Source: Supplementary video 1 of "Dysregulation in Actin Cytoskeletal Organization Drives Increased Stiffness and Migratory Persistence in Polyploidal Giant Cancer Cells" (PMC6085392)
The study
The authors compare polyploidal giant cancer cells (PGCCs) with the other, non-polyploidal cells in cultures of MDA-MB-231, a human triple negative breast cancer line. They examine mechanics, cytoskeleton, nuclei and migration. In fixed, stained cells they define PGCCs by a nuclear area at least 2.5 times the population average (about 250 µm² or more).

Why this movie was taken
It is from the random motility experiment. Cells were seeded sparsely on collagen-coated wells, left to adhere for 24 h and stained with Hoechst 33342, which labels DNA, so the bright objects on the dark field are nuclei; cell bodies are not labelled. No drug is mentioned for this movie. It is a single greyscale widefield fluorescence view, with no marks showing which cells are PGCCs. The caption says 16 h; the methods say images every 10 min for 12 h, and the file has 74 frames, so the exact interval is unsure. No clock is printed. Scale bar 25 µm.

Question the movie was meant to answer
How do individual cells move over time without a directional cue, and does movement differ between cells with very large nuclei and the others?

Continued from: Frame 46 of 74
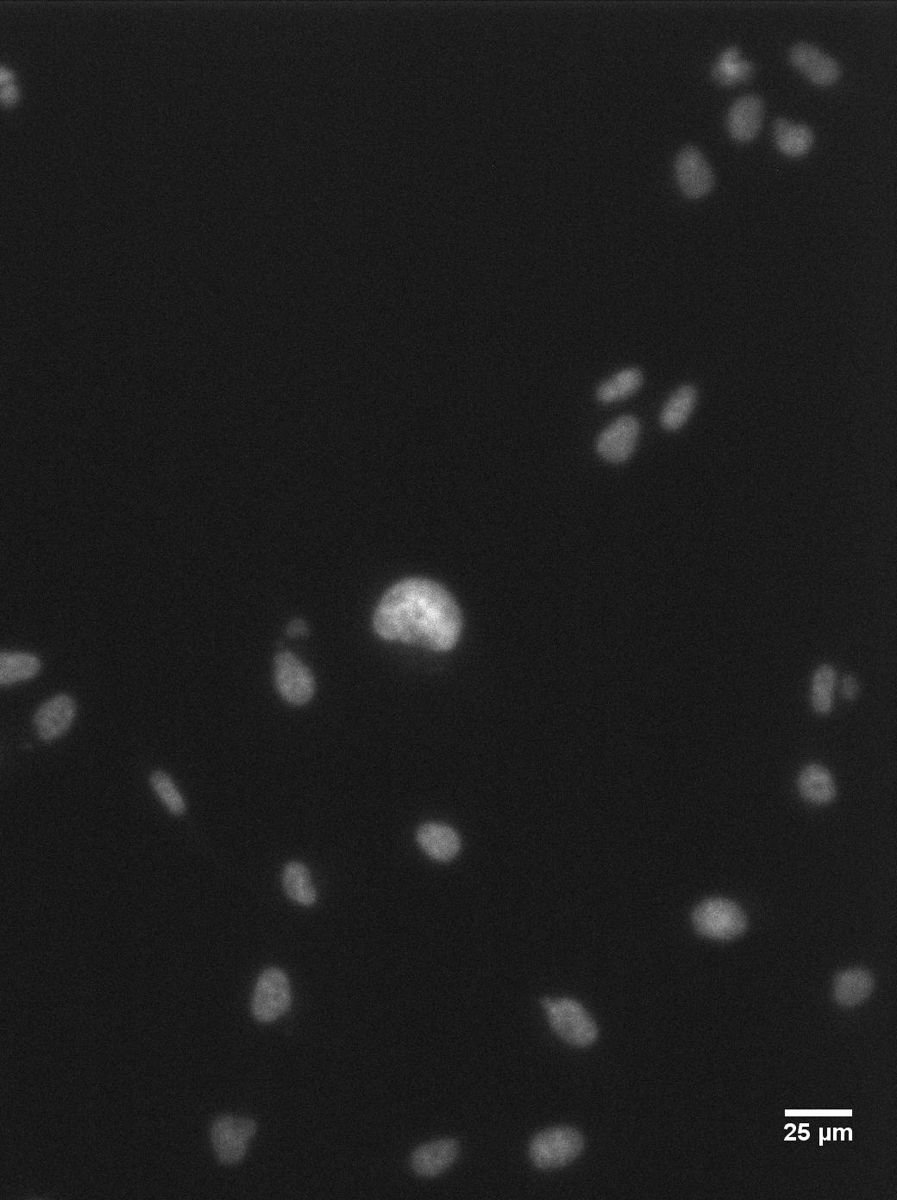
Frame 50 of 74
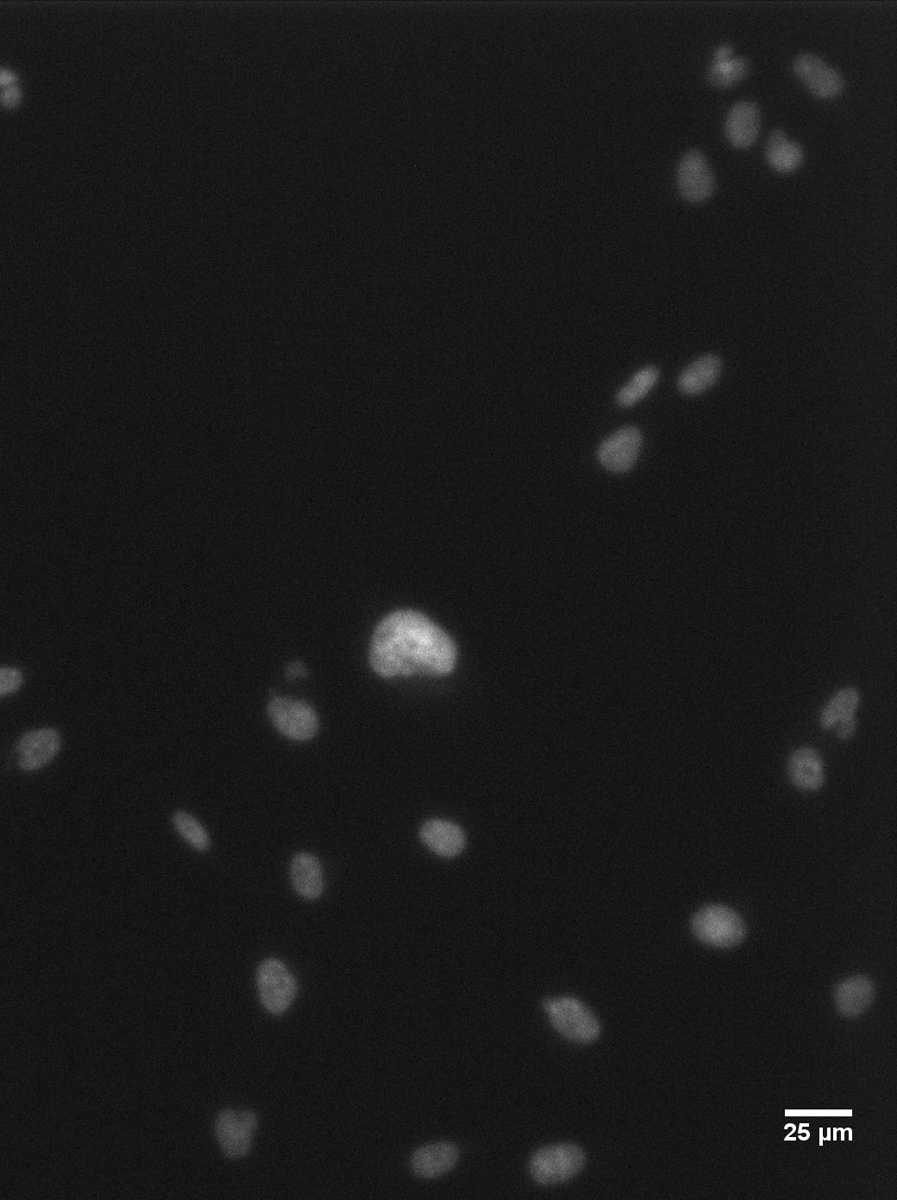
The giant-nucleus cell is now in its most sustained run. Its nucleus moves about 12 µm almost straight downward over four intervals (roughly 40–50 min), at a fairly even 3 µm or so each. Steady movement, unlike its earlier single jump, suggests that protrusion and rear release are better coordinated. The nucleus stays about 32–33 µm wide, with its notch facing the direction of travel, so carrying it requires no visible elongation along the path.

For this stretch it outpaces most of its neighbours. Some four in five ordinary nuclei move less, with a median of only 4–5 µm where earlier they covered 7–11 µm in a similar time, so the reversal comes from ordinary cells slowing as well as from the giant cell speeding up. A few remain faster: the slender nucleus to its lower left moves about 16 µm unevenly, and one in the upper trio continues about 14 µm up and rightward.

Left of the giant cell, the small DNA body now keeps pace with its turning nucleus (about 15 µm each). The persistent taper leaves a thin link possible. At right, the nucleus swings and broadens, mainly in the third interval, bringing its micronucleus into apparent contact.

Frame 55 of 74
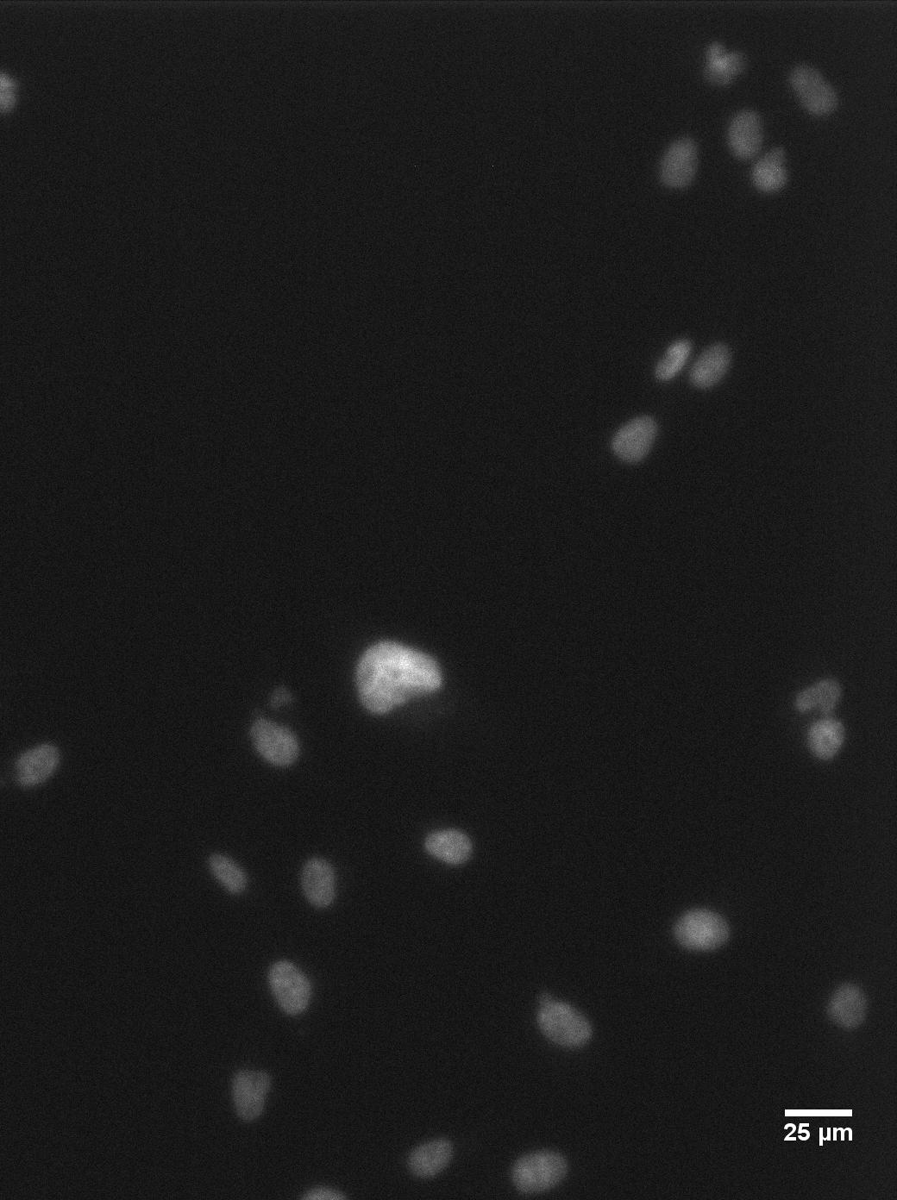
The giant-nucleus cell sustains its run: its nucleus moves about 13 µm over five intervals (roughly 50–65 min), downward and slightly left, at some 2.5–4 µm each. The notch swings to the lower right while a rounded lobe comes to face lower left, so the nucleus turns or tilts as it is carried, and persistent polarity does not need a fixed nuclear orientation.

Some ordinary cells still move faster, in bursts. The slender nucleus at lower left travels about 21 µm roughly along its own axis, quickest in the middle two intervals. In the upper trio, the slender nucleus covers much of its 16 µm in one jump, as sudden rear release could produce, and ends close beside a neighbour, so any earlier repulsion was not lasting.

At right, another cell carries its nucleus about 13 µm up against the nucleus with the micronucleus, which can no longer be followed clearly. Left of the giant cell, the small DNA body again keeps pace with its nucleus.

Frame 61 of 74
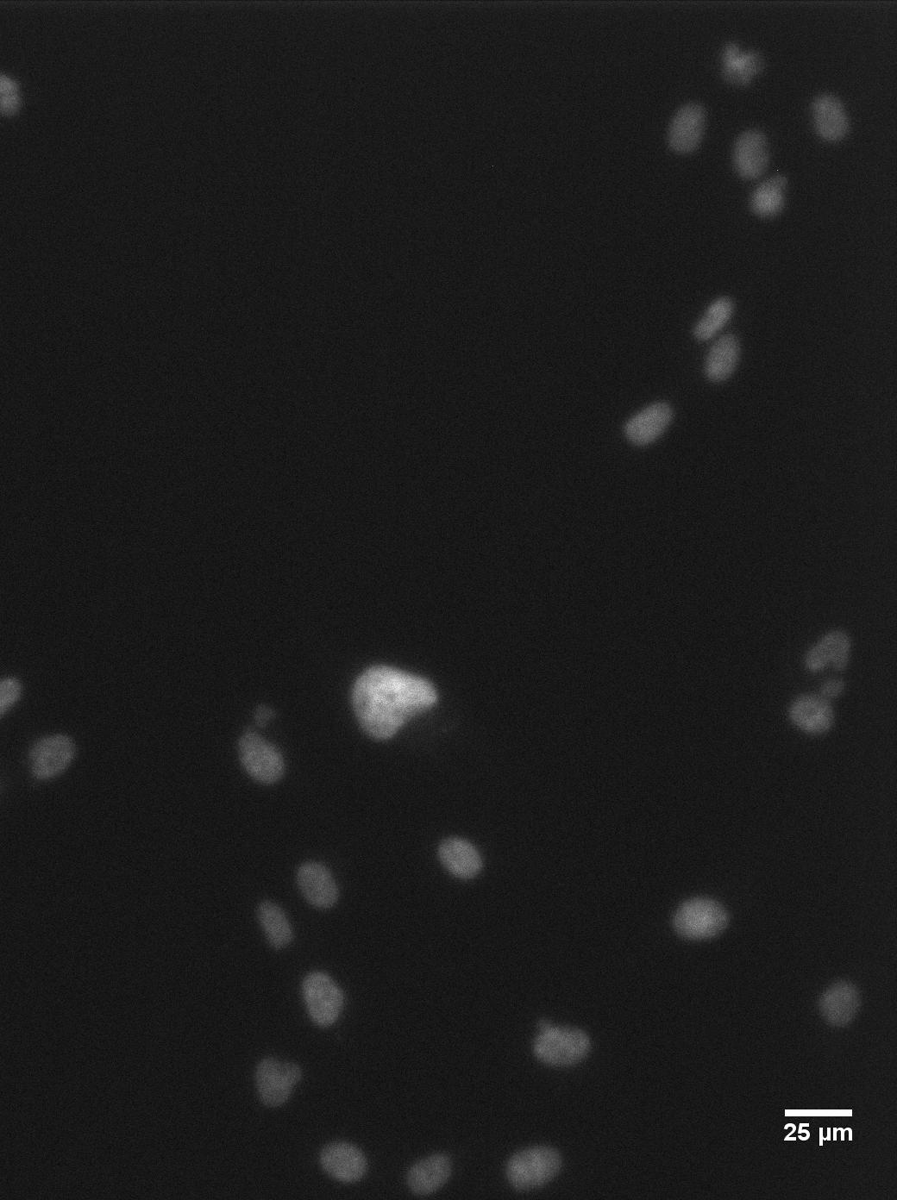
The giant-nucleus cell almost pauses its run, then resumes on the same heading. Its nucleus moves about 9 µm downward over six intervals (roughly 60–80 min), by at most about 1 µm in each of the first two and some 2 µm in each of the last two. Keeping direction through a stall suggests that polarity outlasted a temporary loss of traction or delayed rear release. The nucleus keeps its 32 µm width and lower-right notch, so speed changed without visible reshaping.

Below it, the slender nucleus travels about 26 µm, passing between two others while turning upright. In the upper trio, the slender nucleus moves about 22 µm as its neighbour swings upright, changing their side-by-side alignment to end-to-end. Contact or coincidental steering could explain this. Several other ordinary nuclei move only 4–8 µm, so the speed ranges still overlap.

At right, the two nuclei separate and a small DNA body reappears between them, closer to the lower one. That makes its ownership uncertain. Left of the giant cell, the other small body again keeps pace with its nucleus.

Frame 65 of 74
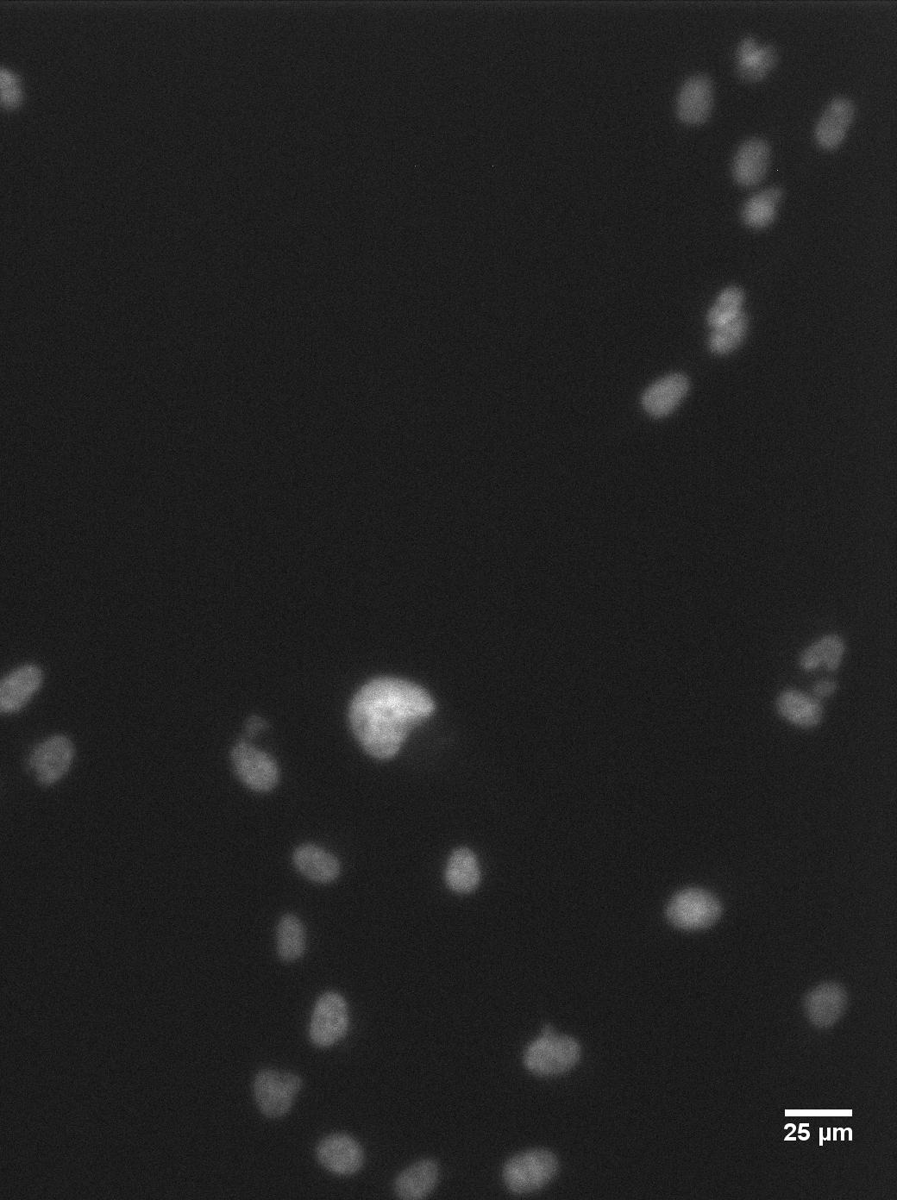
The giant-nucleus cell keeps its downward heading at a slower pace: its nucleus moves about 6 µm over four intervals (roughly 40–50 min), near 1.5 µm each. It lengthens slightly along this path, from about 27 to 30 µm, while its width and lower-right notch persist. Forward pull with the rear still anchored would stretch it this way, but tilting could too.

Ordinary cells are slow too, most of them slower than the giant cell. Below it, several carry their nuclei 5–8 µm while turning them, one from steep to oblique and another upright. In the upper trio, all three nuclei move upward, by about 5–12 µm, and two close from end-to-end to overlapping. Shared pulling through contacts is possible, but so is chance alignment.

At right, the upper nucleus stays bent in a hook and shifts only about 2–3 µm, so whatever load or stiffness holds that shape is steady; the small DNA body between the two nuclei remains unassigned. Left of the giant cell, the taper toward the other small body persists, so a physical link stays possible.

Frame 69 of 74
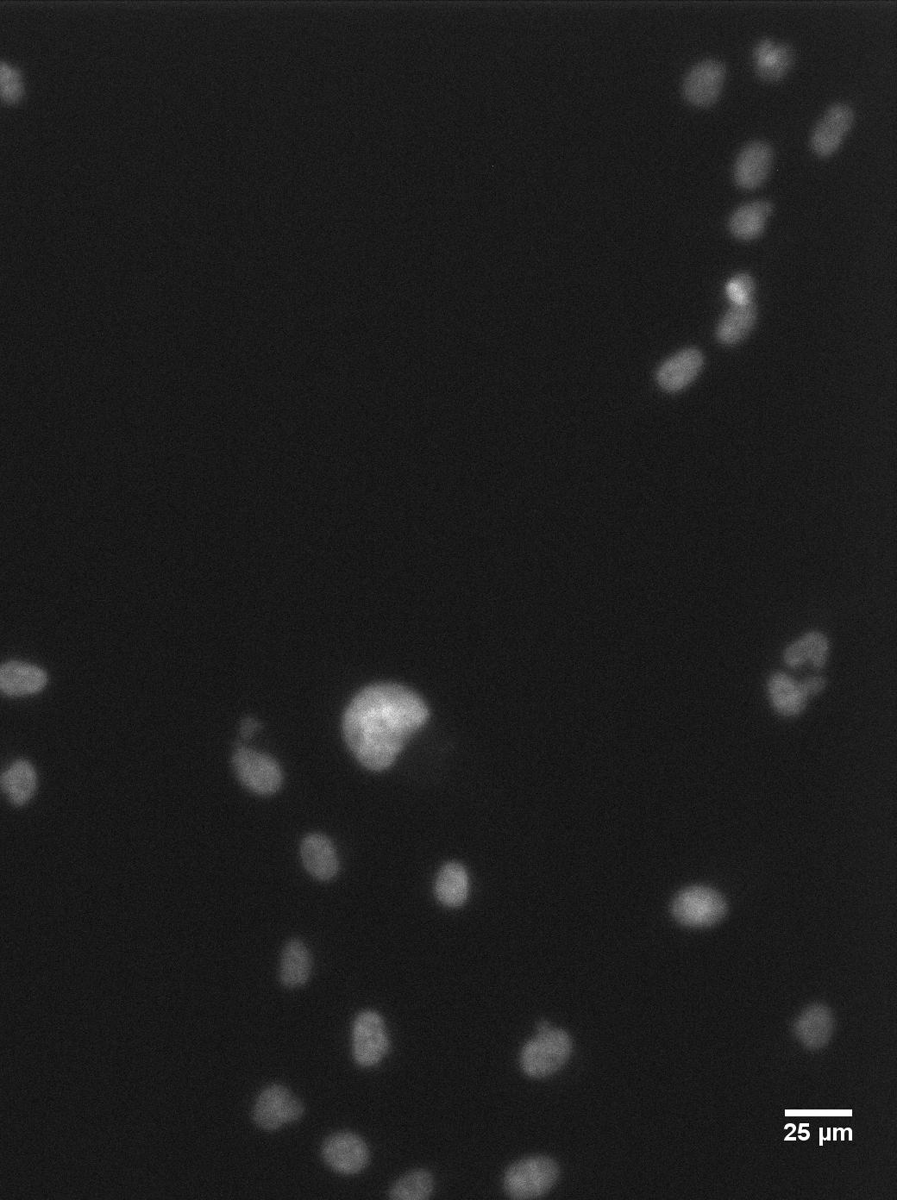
The giant-nucleus cell keeps its lower-left heading but slows again: its nucleus creeps about 4 µm over four intervals (roughly 40–50 min), with its size, notch and lobe kept. Speed therefore keeps varying while direction holds.

Ordinary cells show different rhythms. At far left, one stays put for three intervals, then carries its nucleus about 13 µm in the last, as sudden rear release could produce. Below the giant cell, one moves its upright nucleus about 16 µm sideways in steadier steps, while another turns its nucleus nearly upright with only about 2 µm of travel, so cytoskeletal torque need not mean migration.

In the upper trio, the top nucleus shortens and gains a bright patch where it meets its neighbour. Stacked or folded chromatin would add Hoechst signal; condensation is possible, but nothing divides or fragments. At right, the lower nucleus closes on the small DNA body, though contact alone does not settle ownership.

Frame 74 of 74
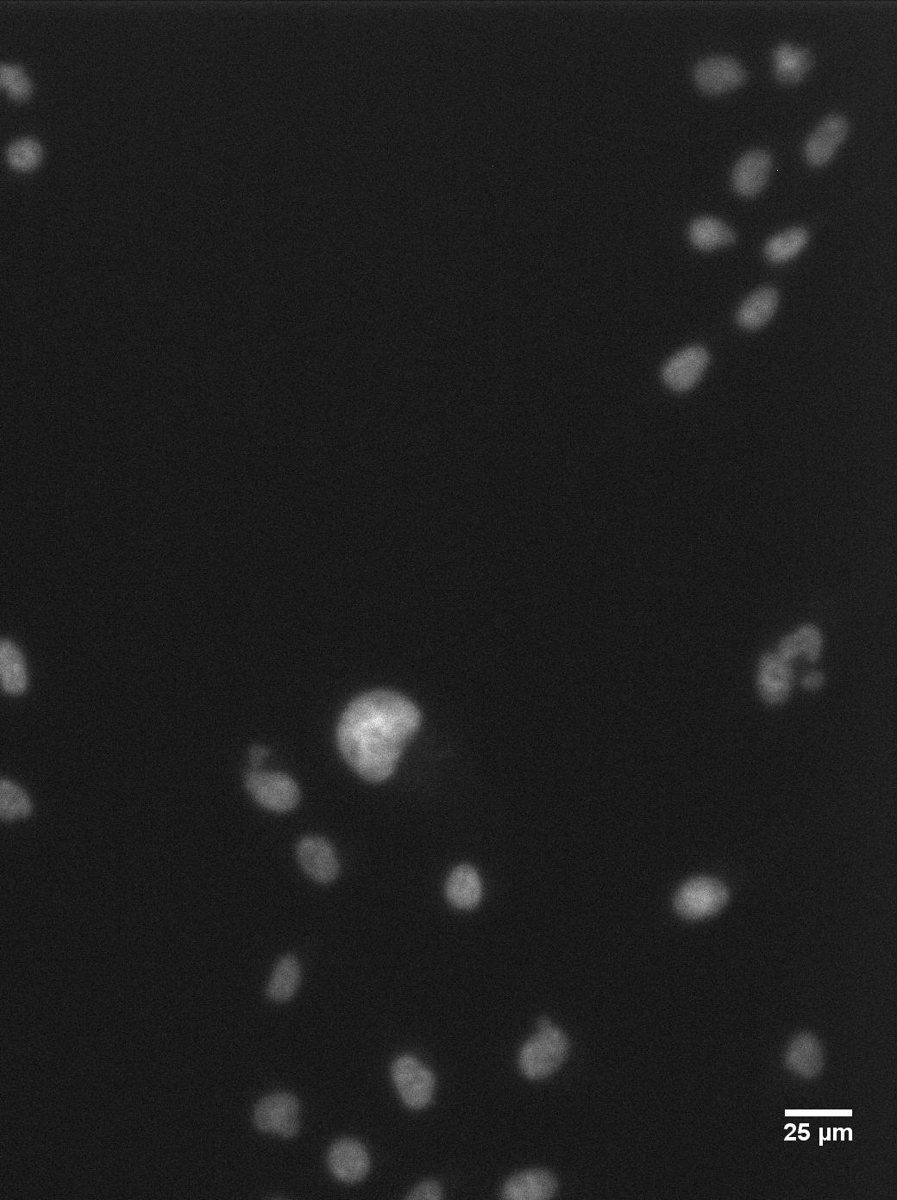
The giant-nucleus cell finishes at a slow creep, moving its nucleus about 4 µm down and slightly left over five intervals (roughly 50–65 min). Its heading, size and notch hold, so polarity again outlasts speed. Below it, an ordinary cell carries its nucleus about 22 µm in even steps of 4–5 µm, curving from rightward to downward, as gradual repolarisation could produce.

In the upper trio, the bright-patched nucleus first compacts, then slips past its leftward-moving neighbour, covering some 13 µm in one interval. It emerges as a smooth oval without the patch, so overlap, folding or compression fits better than condensation.

At right, the small DNA body stays put beneath the hooked upper nucleus as the lower nucleus pulls away about 7 µm, which favours the upper nucleus, with which it first travelled, as its owner. Left of the giant cell, the other body still travels with its tapered nucleus.

Overall, this giant cell began among the slowest, then polarised and persisted, while ordinary cells slowed to well under half their early pace. By now their speeds overlap, and one cell cannot establish a size effect.

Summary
MDA-MB-231 cells crawl on collagen by protruding, gripping and retracting, a cycle known from other work and unseen here; Hoechst shows only the transported nuclei. Times span 10–13 min per frame. Throughout, ordinary cells alternated bursts, pauses and turns on differing headings, and their nuclei rotated, bent and recovered. They also slowed: in 14 ordinary cells followed from first to last frame, the median distance covered per five intervals fell from about 14.5 µm in the first third to about 6 µm in the last. The giant-nucleus cell wavered at first, ending only about 10 µm away by frame 20 (3–4 h). It crept mainly rightward and downward through frames 29–38 (5–8 h), made a 7–8 µm step at frames 41–42 (about 7–9 h), then ran downward through frames 46–55 (7.5–12 h). After a brief stall it crept on, with its heading largely kept, to frame 74 (12–16 h). Net displacement was about 90 µm, of roughly 125 µm summed between sampled frames. The cell thus gained persistence, and some speed in mid-movie. Its nucleus kept a notch and changed shape without obvious fragmentation. No chromosome segregation was seen in any frame. The whole field shifts by 1–2 µm in some intervals, probably stage jitter, so the smallest steps are uncertain.

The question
Partly answered. Individual cells move intermittently and independently, with occasional close passes that may influence heading. The difference between the single giant-nucleus cell and the others changed with time. Up to about frame 23 most ordinary cells outran it, by up to 49 µm in four intervals (frames 1–5) and 62 µm in five (frames 13–18), against 3–9 µm for the giant. From about frame 29 it matched their median, and over frames 40–55 it exceeded about 80% of them (12 µm against a median of 4.5 µm over frames 46–50), because it sped up and they slowed. It never showed their fastest bursts. Its net displacement was the third largest of the 15 cells followed throughout, although fast cells that left the field are missing from that comparison. A small round nucleus stayed almost still through frame 33, so early low motility was not unique to it. One giant cell cannot establish a size effect, and nuclear tracks miss cell-edge behaviour.

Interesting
First, the giant nucleus enlarges, from about 490 µm² (frame 1) to 680 (frame 35) and 700 (frame 74), after a compressed low near 370 (frame 11). Its total Hoechst signal stays about six to seven times that of ordinary nuclei throughout, assuming the display is linear, so flattening or spreading fits better than DNA replication; ordinary nuclei also broaden, by about 20%. Confidence is moderate. EdU or FUCCI reporters and confocal volume would discriminate.

Second, the fragmented DNA body near the top persists and loosens into separate lobes (frames 20, 35, 50). It may be a living cell's multilobed nucleus rather than an apoptotic remnant; confidence is low to moderate. Membrane, lamin and live caspase reporters would test this.

Third, no nucleus divides in any of the 74 frames, and the count stays near 27–28, while the ordinary cells slow. At the 42 h doubling time reported for a CD44-high MDA-MB-231 subset [PMC8247099], some 6–9 divisions would be expected among 28 cells in 12–16 h. In other cells, as little as 57 nM Hoechst curbed proliferation [PMC11468280] and strong illumination prolonged mitosis [PMC10620154], so dye and light could be restraining both division and motility here. Exhausted medium or crowding into contacts could slow cells too. Confidence is low to moderate. Unstained phase-contrast controls and DNA-damage staining would test it.

